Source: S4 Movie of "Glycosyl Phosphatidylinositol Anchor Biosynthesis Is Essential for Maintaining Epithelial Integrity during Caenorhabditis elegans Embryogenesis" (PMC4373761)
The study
The authors use a temperature-sensitive missense allele, pigv-1(qm34), to study what glycosylphosphatidylinositol (GPI)-anchored proteins do in C. elegans embryos. PIGV-1 is the worm ortholog of human PIGV, an enzyme that helps build the GPI anchor, which tethers some proteins to the outer face of the plasma membrane. The allele is inactivated at 25 °C.

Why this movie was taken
It follows a single pigv-1(qm34) embryo from the beginning of elongation, the stage when the embryo normally lengthens into a worm shape; S3 Movie is the wild-type counterpart. The embryo expresses HMP-1::GFP, used as a marker of epidermal apical cell junctions. The display appears to be inverted greyscale, with GFP signal dark. Fluorescence was imaged by spinning-disk confocal microscopy. Single panel; parts of neighbouring embryos may be visible at the edges. The printed clock is in minutes, from 0 to 480, over 81 frames (about 6 min apart). Scale, embryo orientation, projection method and filming temperature are not stated for this movie.

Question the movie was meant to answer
How do the shape of the embryo and its epidermal junctions change over time when pigv-1 is mutated?

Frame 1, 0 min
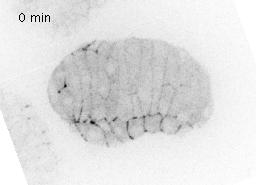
This is a *C. elegans* embryo at the start of elongation, when the epidermis normally squeezes a bean-shaped embryo into a long, thin worm. In wild type, actomyosin contracts most strongly in the lateral seam cells, while circumferential actin bundles in the dorsal and ventral epidermal cells carry the tension around the body. HMP-1, the worm α-catenin, couples this actin to cadherin at the apical junctions, so HMP-1::GFP outlines the cells and marks where force passes between them. Body-wall muscle is needed later, beyond about twofold. Losing PIGV-1 function should leave GPI-anchored proteins poorly attached to cell surfaces, and the movie asks whether shape and junctions survive elongation without them.

The embryo is still a plump ovoid, so little elongation has occurred. It appears to be seen dorsolaterally: long, faint junctions run across the back, probably bordering dorsal epidermal cells that have already intercalated, and they meet a row of compact cells along one flank, probably seam cells. HMP-1 is stronger around these flank cells but uneven, with dense patches separated by weak stretches. That could mean immature or disturbed junctions, or borders curving out of focus, so a defect cannot yet be called. Ventral closure is not visible from this side.

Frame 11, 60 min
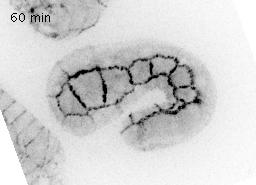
The epidermis is elongating despite the mutation: little changes before 12 min, then a ventral indentation deepens from 18 min and the tail extends forward beneath the trunk, taking the body to roughly 1.7 times its starting length by 60 min. The flank cells now form a continuous lateral row, supporting their identity as seam cells; the embryo has also rolled to show this side. Some seam cells shorten around the circumference and lengthen along the body, as expected if actomyosin is squeezing the embryo.

HMP-1 accumulates into nearly continuous belts, especially at some seam–seam borders in the head and trunk, so the early gaps probably reflected immature or obliquely viewed junctions. The wild-type counterpart builds similar belts, so continued junction assembly is the simplest reading, although the roll also improves the view. Amount is not force: sensor work finds that tension on HMP-1 falls between 1.3-fold and 1.5-fold (PMC5821396). The belts remain beaded and uneven, but no tear is visible. Dorsal borders fade, consistent with the known fusion of dorsal epidermal cells or loss of focus. PIGV-1 impairment has therefore not blocked early contraction here.

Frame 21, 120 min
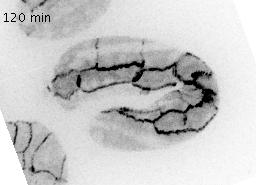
The embryo nears twofold, so actomyosin squeezing still works with PIGV-1 impaired. The tail advances steadily beneath the trunk until about 90 min, when the body is about 1.9 times its starting length, and seam cells keep changing shape: the large anterior seam cell, slightly taller than long at 60 min, is now a strip about three times longer than high. Its HMP-1 remains concentrated at end borders and along the dorsal edge. This pattern need not map force: in wild-type seam cells, HMP-1 tension did not differ between dorsal and ventral borders, and was higher at some seam–seam borders (PMC5821396).

From about 96 min the posterior body shifts, and by 108 min the whole body rolls sharply, taking the seam row largely out of view; it is back by 114 min. Body-wall muscle has probably begun to contract, as it does near this stage in wild type; the tail's brief retreat then reflects movement, not lost length, since the tail is well forward again by 120 min. The two transverse borders on the dorsal side, with little between them, support fusion of most dorsal cells.

At the posterior bend, HMP-1 junctions bunch into dense, crooked clumps. Folding of the epidermis or local junction disturbance could cause this; motion during acquisition may exaggerate it. No rupture is visible.

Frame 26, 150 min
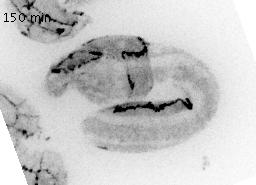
Body-wall muscle now appears to be working vigorously, so PIGV-1 impairment has not stopped the embryo reaching the twitching stage. The body rolls back and forth between frames: seam cells move to the dorsal edge at 132 min, face us again at 138 min, then turn away through 150 min. The head and trunk now show mainly ventral epidermis, with a transverse HMP-1 border. Lost seam outlines therefore do not mean lost junctions.

The clumped HMP-1 at the posterior bend opens into a continuous belt by 132 min, so that crowding was mostly reversible folding. Behind the narrow head, the anterior seam borders form a small loop at 132 and 144 min but straighten at 138 min, so that too reverses with posture. The dense zigzag along the trunk-facing edge of the posterior body at 150 min is probably similar buckling under compression. The abrupt edge behind the head could be a twist, or movement during acquisition.

The tail reaches somewhat farther forward at 144 min than at 90 or 120 min, so slow lengthening may continue between these swings. No rupture is visible.

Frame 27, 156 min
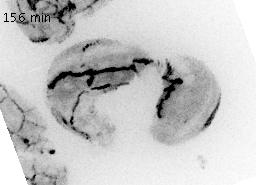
Body-wall muscle is probably still swinging the embryo through large postures: within one 6 min interval the head curls ventrally and the trunk rolls, bringing the anterior seam row back into view. Its long borders are nearly straight, and a short transverse HMP-1 border still separates neighbouring seam cells. These junctions were therefore hidden at 150 min rather than lost, and they have withstood the movement so far.

The posterior body, which had extended forward beneath the trunk, now shows only as a rounded mass across an apparent gap. Such a fast change fits bending or rolling out of the imaged depth better than slow epidermal relaxation, but true retraction remains possible until the tail reappears. HMP-1 zigzags along the concave side of the posterior bend, supporting buckling under compression. The comb-like streaks between trunk and posterior probably reflect movement during acquisition, so this break cannot be read as a tear; no expelled tissue is visible.

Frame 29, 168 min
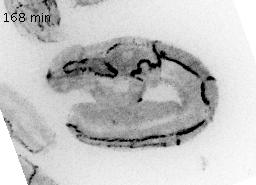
The posterior body swings back into view by 162 min and again lies long beneath the trunk, so its disappearance at 156 min was bending or rolling, not retraction. The tail now reaches farther forward than at any time so far, nearly beneath the head, as expected if the body is at about 1.9 times its starting length. Its seam cells stay narrow and extended: HMP-1 forms two long, nearly parallel borders, suggesting that this region still holds its shape.

The anterior seam borders, nearly straight at 156 min, are again crowded into a small loop and a thick zigzag at 162 and 168 min, behind a narrow head and a dorsal bulge. Much the same arrangement appeared at 132 and 144 min and opened in between, so a repeated muscle-driven bend explains it better than collapse of the anterior epidermis. The overall posture changes much less than before, although seam borders at the posterior bend still shift toward the trunk.

Diffuse tissue bridges trunk and tail. It was also present in this posture at 132–150 min and gave way at 156 min, so it is most likely ventral body wall overlapping the posterior body; no torn margin is resolved.

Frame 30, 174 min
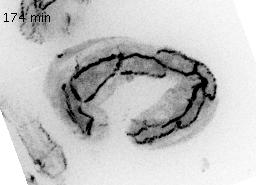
Muscle-driven bending and rolling probably resume on a large scale, and the anterior epidermis is intact: within 6 min its crumpled seam borders open into a nearly continuous chain of seam cells from the ventrally curled head to the tail. HMP-1 runs smoothly along the long borders and across a clear transverse seam–seam border, so these junctions have survived repeated folding. The bridge between trunk and tail has also given way to clear space without visible loose cells, as expected of overlapping body wall rather than a ventral rupture.

Several trunk seam cells look broader than the narrow strips seen earlier. They may simply face us more squarely, but some relaxation cannot be excluded. The tail reaches less far forward than at 168 min, and HMP-1 bunches at the posterior bend, where the epidermis is probably folded. The tail has disappeared and returned before, so bending can explain this, but the start of a retraction is also possible. Small breaks at cell corners may reflect focus or movement.

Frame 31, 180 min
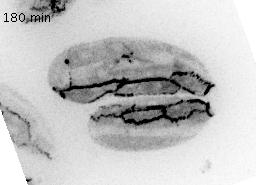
Body-wall muscle probably rolls and refolds the body again: the open C-shaped posture becomes a tight hairpin, with the trunk turning its dorsal side toward us and the head curling out of view. The tail moves forward beneath the trunk once more, so its short reach at 174 min was at least partly bending; it still stops short of where it lay at 168 min, by roughly a seventh of the starting body length. The same trunk seam cells now look narrower, with a slanted border between them, so most of their apparent broadening was viewing angle and posture rather than relaxation.

HMP-1 stays continuous along the dorsal seam border, and the clump at the posterior bend has opened into separate cell outlines, again as expected for reversible folding. Posterior seam borders remain wavy, probably because that region is slack or compressed. The broad dorsal surface has few borders, supporting fusion; the small HMP-1 cluster there could be a junction remnant or internal epithelium. No rupture is visible, but neither is net lengthening.

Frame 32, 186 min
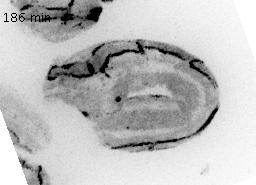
The embryo probably makes another large muscle-driven roll and refolding: within 6 min the tight hairpin becomes a broadly curved body, and the seam rows move from facing us to the outer curve. The HMP-1 belts there are mostly smooth and long, as expected where the epidermis is stretched around a convex bend. Behind the narrowed head, by contrast, seam borders step sharply and thicken, a sign of folding or local constriction. Short breaks in the trunk row could be borders leaving focus, so junction failure cannot be called.

The deeper tissue now shows a curved mass, probably intestine, around a slit that is probably the ventral space between trunk and posterior body. The faint HMP-1 line in the slit may mark ventral epidermis seen edge-on.

Diffuse tissue with few junctions again spans the region between head and posterior body. A similar bridge at 168 min cleared, so overlap remains plausible, but the ragged, oblique edge reopens the possibility of an anterior ventral rupture. The next frames should show whether it reverses.

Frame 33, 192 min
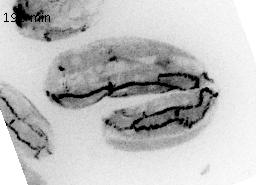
Body-wall muscle probably rolls the embryo again and leaves it twisted: the trunk now turns its dorsal side toward us, with its seam row along the inner edge of the fold, while the posterior body shows its seam cells nearly face-on. The bridge between head and posterior body has given way to clear space with no loose cells, and the head is broad and rounded again. The ragged edge at 186 min was therefore more likely overlap or oblique viewing than a ventral rupture.

HMP-1 stays continuous along much of the trunk and encloses elongated posterior seam cells, so adhesion still holds through these bends. At the posterior bend the borders turn jagged and comb-like. The moving wild-type counterpart shows the same teeth, so movement during acquisition probably makes most of them, along with the abrupt overlap of trunk seam cells; compression may add to the crowding.

The tail lies farther back than at 168 min, by about a fifth of the starting body length, although the posture at 180 min was similar. Elongation has therefore stopped, and the body may be settling shorter, if rolling does not hide part of it.

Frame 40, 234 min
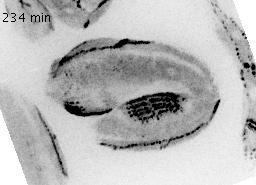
The embryo now seems unable to lengthen although its body-wall muscle probably still moves it, so a stall is better supported. The wild-type counterpart is clearly beyond this length by about 90 min of its own clock and nearly threefold or longer by 180 min. From 204 through 228 min the trunk mostly keeps the same folded posture, rocking slightly, and the tail never regains the reach it had at 168 min, so slight retraction is possible. Posterior seam cells look narrow and crumpled at 222 min but broad at 228 min, which fits rolling and folding better than lasting relaxation.

HMP-1 clumps at the inner posterior bend from 204 to 228 min, longer than earlier buckling, as expected if slack epidermis is held compressed there. By 234 min a fast roll carries seam borders to the outer curve, where they form long beaded lines, so adhesion still holds at least there. The stacked parallel HMP-1 rows inside the bend are most likely one moving border recorded several times, as in the moving wild type.

A speck ventral to the trunk from about 216 min is a distinct small round body at 222 min, with two bodies at 228 min; they are out of view at 234 min. They could be extruded cells or debris, but no torn margin is visible.

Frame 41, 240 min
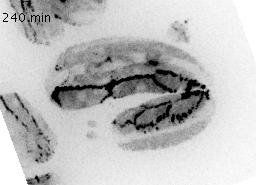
Body-wall muscle probably rolls the embryo again, bringing the seam cells from the outer curve of the body back to the inner side of the fold, facing us. The stacked HMP-1 rows have gone within 6 min and separate seam-cell outlines are visible in the bend region, as expected if the rows were a moving border recorded repeatedly. HMP-1 forms a thick belt along the dorsal edge of the trunk seam cells and across the borders between them, so adhesion there still holds.

The posterior seam cells look short and broad, and their outer border is broken into comb-like teeth. Movement during acquisition probably makes the teeth, as it does in the wild-type counterpart, and splits off the pale outer strips of body; buckling of slack epidermis along a stalled body could contribute. The tail still ends partway beneath the trunk, without clear lengthening.

Two faint round bodies again lie ventral to the head, much as at 228 min, so they persist through the roll rather than being a single-frame fragment. They could be escaped cells or loose debris; no torn margin is visible, so rupture remains unproven.

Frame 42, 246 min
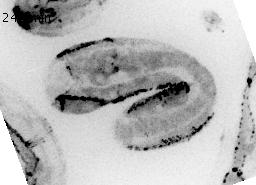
The embryo probably rolls on its long axis under body-wall muscle, so head and trunk now turn a dorsal or ventral face toward us. HMP-1 belts lie along the inner edge of the fold and along the outer edge at the head and posterior body, probably the two opposite seam rows seen nearly edge-on. The borders between seam cells are thus mostly hidden, not lost.

The body outline is continuous around the bend, so the pale strips at 240 min were probably motion fragments. The two round bodies near the head are not visible, but they were also hidden during the roll at 234 min, so this says nothing about whether they have left the embryo.

On the concave side of the posterior bend, HMP-1 again packs into a dense comb. The outer posterior belt is also beaded and jagged, although bending should stretch it, so compression alone does not explain the teeth. Movement during acquisition is the likelier cause, since rolling wild-type embryos show similar rows; uneven junctions cannot be excluded. The tail still lies well behind its 168 min reach, by about a quarter of the starting body length, so elongation has stalled or slightly reversed.

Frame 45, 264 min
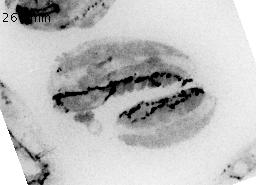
Body-wall muscle probably keeps rolling an embryo that is no longer lengthening: the seam rows stay mostly along the inner fold at 252 min, the head and trunk twist sharply by 258 min, and much of the earlier posture returns by 264 min. The tail ends where it did at 246 min.

The trunk seam cells now face us more, and HMP-1 remains strong along their dorsal border and on a slanted seam–seam border, so adhesion there survives the twisting. Their ventral margin forms a series of lobes. Slack epidermis bulging between folds could do this, though movement during acquisition could also scallop it. Posterior HMP-1 separates into two jagged rows around narrow seam cells.

Round bodies lie ventral to the head at 252, 258 and 264 min, as they had on and off since 222 min; a pale, ring-like sphere joins them at 258 and 264 min. Their repeated return suggests extruded cells or debris staying beside the embryo. One touches the head, so a local leak is possible, but no torn margin shows.

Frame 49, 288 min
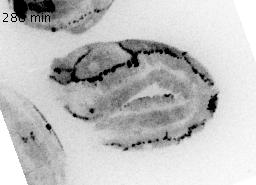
The embryo is still stalled, short of the reach it had at 168 min, and body-wall muscle probably moves it in bursts. Until 282 min the trunk holds nearly one posture and the tail gains no ground, while the posterior seam cells open from jagged strips into clear outlines by 276 min and crumple again by 282 min. This reversible change fits slack epidermis folding as the body rocks. The trunk's scalloped margin at 264 min smooths by 270 min, so those lobes were transient folds or motion.

By 288 min a fast roll carries the seam row to the outer curve, with probable intestine curving around the ventral space. HMP-1 still joins the borders of a broad anterior cell, so adhesion holds there; a clump on the convex posterior bend is not explained by compression, but could be a seam–seam border seen end-on or smeared by the roll.

The round bodies shift between head and tail through 282 min, so they are probably loose inside the eggshell. Tissue again bridges head and posterior body, with a curved HMP-1 line at its edge: overlap is likely, but a ventral bulge remains possible.

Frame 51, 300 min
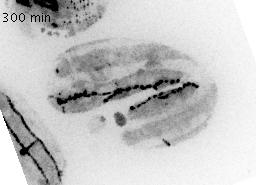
The embryo probably rolls quickly under body-wall muscle between 288 and 294 min, then largely holds its posture to 300 min, with no net lengthening. The roll carries a seam row from the outer curve to the inner fold. The bridge between head and posterior body has cleared by 294 min, so it was more likely overlap than a persistent ventral bulge.

HMP-1 forms a long trunk belt with a slanted branch, probably a seam–seam border, so adhesion persists there. Crowded HMP-1 on the posterior side of the bend at 294 min spreads into a longer beaded line by 300 min, as expected if a compressed fold partly opens. The beading remains, but seam belts also become beaded late in the wild-type counterpart, so beads alone do not show damage. The broad outer surface has few borders, consistent with fused dorsal epidermis.

The densest round body moves from beside the head toward the tail and looks oval by 300 min, supporting loose material inside the eggshell. It could be an extruded cell, but no torn margin is visible.

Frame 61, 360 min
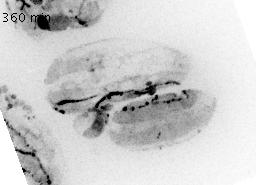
The embryo now moves much less, probably begins to lose tissue ventrally, and its dorsal trunk starts to fail. Head and trunk hold nearly one posture throughout, with only small rocking, so body-wall muscle activity has probably weakened or become unable to bend the body. The tail reaches slightly farther forward by 360 min, but its broader outline suggests spreading or shifted posture rather than renewed elongation.

The dorsal trunk pales strongly between 324 and 354 min: its diffuse signal is less than half its 300 min level by 360 min. The posterior body does not fade in the same frames, so bleaching cannot explain this; the fused dorsal epidermis may be losing its contents or moving out of the imaged depth.

Between head and tail, the pale sphere with its dense body is joined by a cluster at 330 min, a chain touching the trunk by 348 min, and a thicker, HMP-1-bearing mass by 360 min. This steady growth favours escaping cells over merely loose debris, although aggregation of fragments is possible and no torn margin is resolved.

Posterior seam cells keep clear HMP-1 outlines at 312 and 324 min. At 360 min their lower border is separated dots and the trunk belt gains a clump, which tilt or focus could produce. The anterior belts remain long and smoother.

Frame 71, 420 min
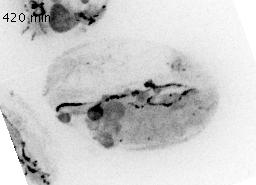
The embryo probably keeps losing cells ventrally, while its epidermis neither lengthens nor fails everywhere. Between head and tail, the elongated mass becomes a dense, HMP-1-rich round body by 384 min, and by 408–420 min it is a cluster of several rounded bodies against the trunk and tail. Rounding suggests cells that have lost their attachments, perhaps dying epidermal cells that retain HMP-1. Another round body lies beside the head from 408 min. Loose fragments collecting there remain possible, since no torn margin is resolved.

The posterior dots of 360 min rejoin into lines at 366–378 min and outline seam cells through 408 min, so those junctions had not broken down. The trunk belt also smooths before breaking into pieces with a new clump at 414–420 min, which needs to persist to count as failure. Over the dorsal side of the posterior bend, a dense, crooked HMP-1 structure is sharp at 384, 396, 402 and 414 min and faint between, so it is probably a deeper or collapsed epithelium passing through focus.

The dorsal trunk stays very pale while the posterior body does not, so the dorsal loss is lasting. Head and trunk barely move, so muscle-driven bending stays weak. The gap between trunk and posterior body partly closes, probably through slack tissue spreading or slight rolling.

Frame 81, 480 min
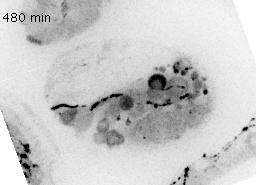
The embryo now appears to be disintegrating, with junctions failing mainly at its posterior end. The trunk clump at 420 min persists as an HMP-1-rich cluster, and from 438 min separate round bodies lie near it. By 480 min such bodies surround the posterior bend, and the seam outline there is reduced to short pieces and dots. This persistence supports real junction breakdown, probably with cells rounding up and dying, although no torn margin is resolved. The dorsal trunk remains very pale, so deterioration is not confined to the posterior.

Body-wall muscle may still roll the body briefly: a seam row appears along the outer posterior edge at 432 min and is gone by 438 min. A dense body beside the trunk shifts toward the bend from 450 min and is probably the HMP-1-rimmed sphere at 480 min, suggesting a loose, perhaps vacuolated cell.

Anterior and trunk belts remain long, so junction failure is regional. PIGV-1 impairment thus spares early squeezing here but not later lengthening or epidermal integrity. Whether adhesion, matrix or muscle support fails first is not shown; loss of apical matrix proteins, for example, can detach muscle and arrest embryos near twofold before they rupture (PMC5769628).

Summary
Elongation normally depends on actomyosin squeezing the epidermis, with HMP-1-containing junctions passing force between cells; later lengthening also needs body-wall muscle. In this embryo the first phase worked. From 18 min the body indented ventrally and the tail advanced, reaching about 1.9 times the starting length by 90 min as seam cells narrowed and HMP-1 formed nearly continuous belts. Large movements from about 96 min suggest that muscle began contracting. The tail reached farthest forward at 162–168 min, then fell back and never regained that reach: by 246–264 min it ended about a quarter of a starting body length short of it, so elongation stalled and may have partly reversed. Seam borders crumpled and reopened (168–174 min), showing that adhesion tolerated considerable deformation. Movement declined from about 300 min. Round bodies appeared beside the embryo from about 222 min and grew into a cluster between head and tail from 330 min. The dorsal trunk lost more than half its diffuse signal between 300 and 360 min while the posterior body kept its own. Junction pieces and round bodies surrounded the posterior bend by 480 min, although trunk and anterior HMP-1 belts persisted in long segments.

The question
With pigv-1 mutated, the embryo changed from a plump ovoid (0 min) to a folded body near twofold (168 min), then stalled, lying somewhat shorter (192–300 min), and finally degenerated (480 min). The wild-type counterpart starts similarly and builds similar belts, but is already rolling by 60–72 min, is clearly longer by about 90 min, becomes several-fold long and is out of its shell at 366 min. HMP-1 junctions in the mutant assembled into belts, survived repeated folding, and finally fragmented, most clearly around the posterior bend. Many earlier gaps, clumps and combs were reversible and also occur in the moving wild type, so they reflect folding or movement more than junction failure. No torn epidermal margin was resolved. One embryo of each kind, without stated filming temperatures, cannot show how typical this is or whether junction failure causes the stall; rolling also limits length estimates.

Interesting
1. Early squeezing and later extension separate: the body stalls, and its tail draws back, although it still moves. Muscle may contract without its force becoming lasting epidermal lengthening, perhaps through faulty attachment or matrix; embryos lacking apical matrix proteins can arrest near twofold with detached muscle and then rupture (PMC5769628). Stall: confident; retraction: moderate; cause: speculative. Test with muscle, hemidesmosome and matrix markers, tissue-specific pigv-1 rescue and timed temperature shifts.

2. Jagged, stacked or beaded HMP-1 (234–246 and 288 min) looks like damage but is not specific to the mutant. The wild-type counterpart shows the same combs when it moves and beaded belts late in elongation. The lasting fragmentation after 420 min is better evidence of junction failure. Fairly confident. Test by faster imaging in paralysed embryos of both genotypes with an actin marker.

3. The dorsal trunk pales (324–354 min) as round bodies cluster ventrally, before the posterior junctions fragment. Bleaching does not fit, because the posterior body keeps its signal. The fused dorsal epidermis may be dying or leaking, or leaving the imaged depth. Paling and accumulation: confident; origin and link: uncertain. Test with membrane and cell-fate markers, a dye for membrane rupture and *ced-3* mutants.

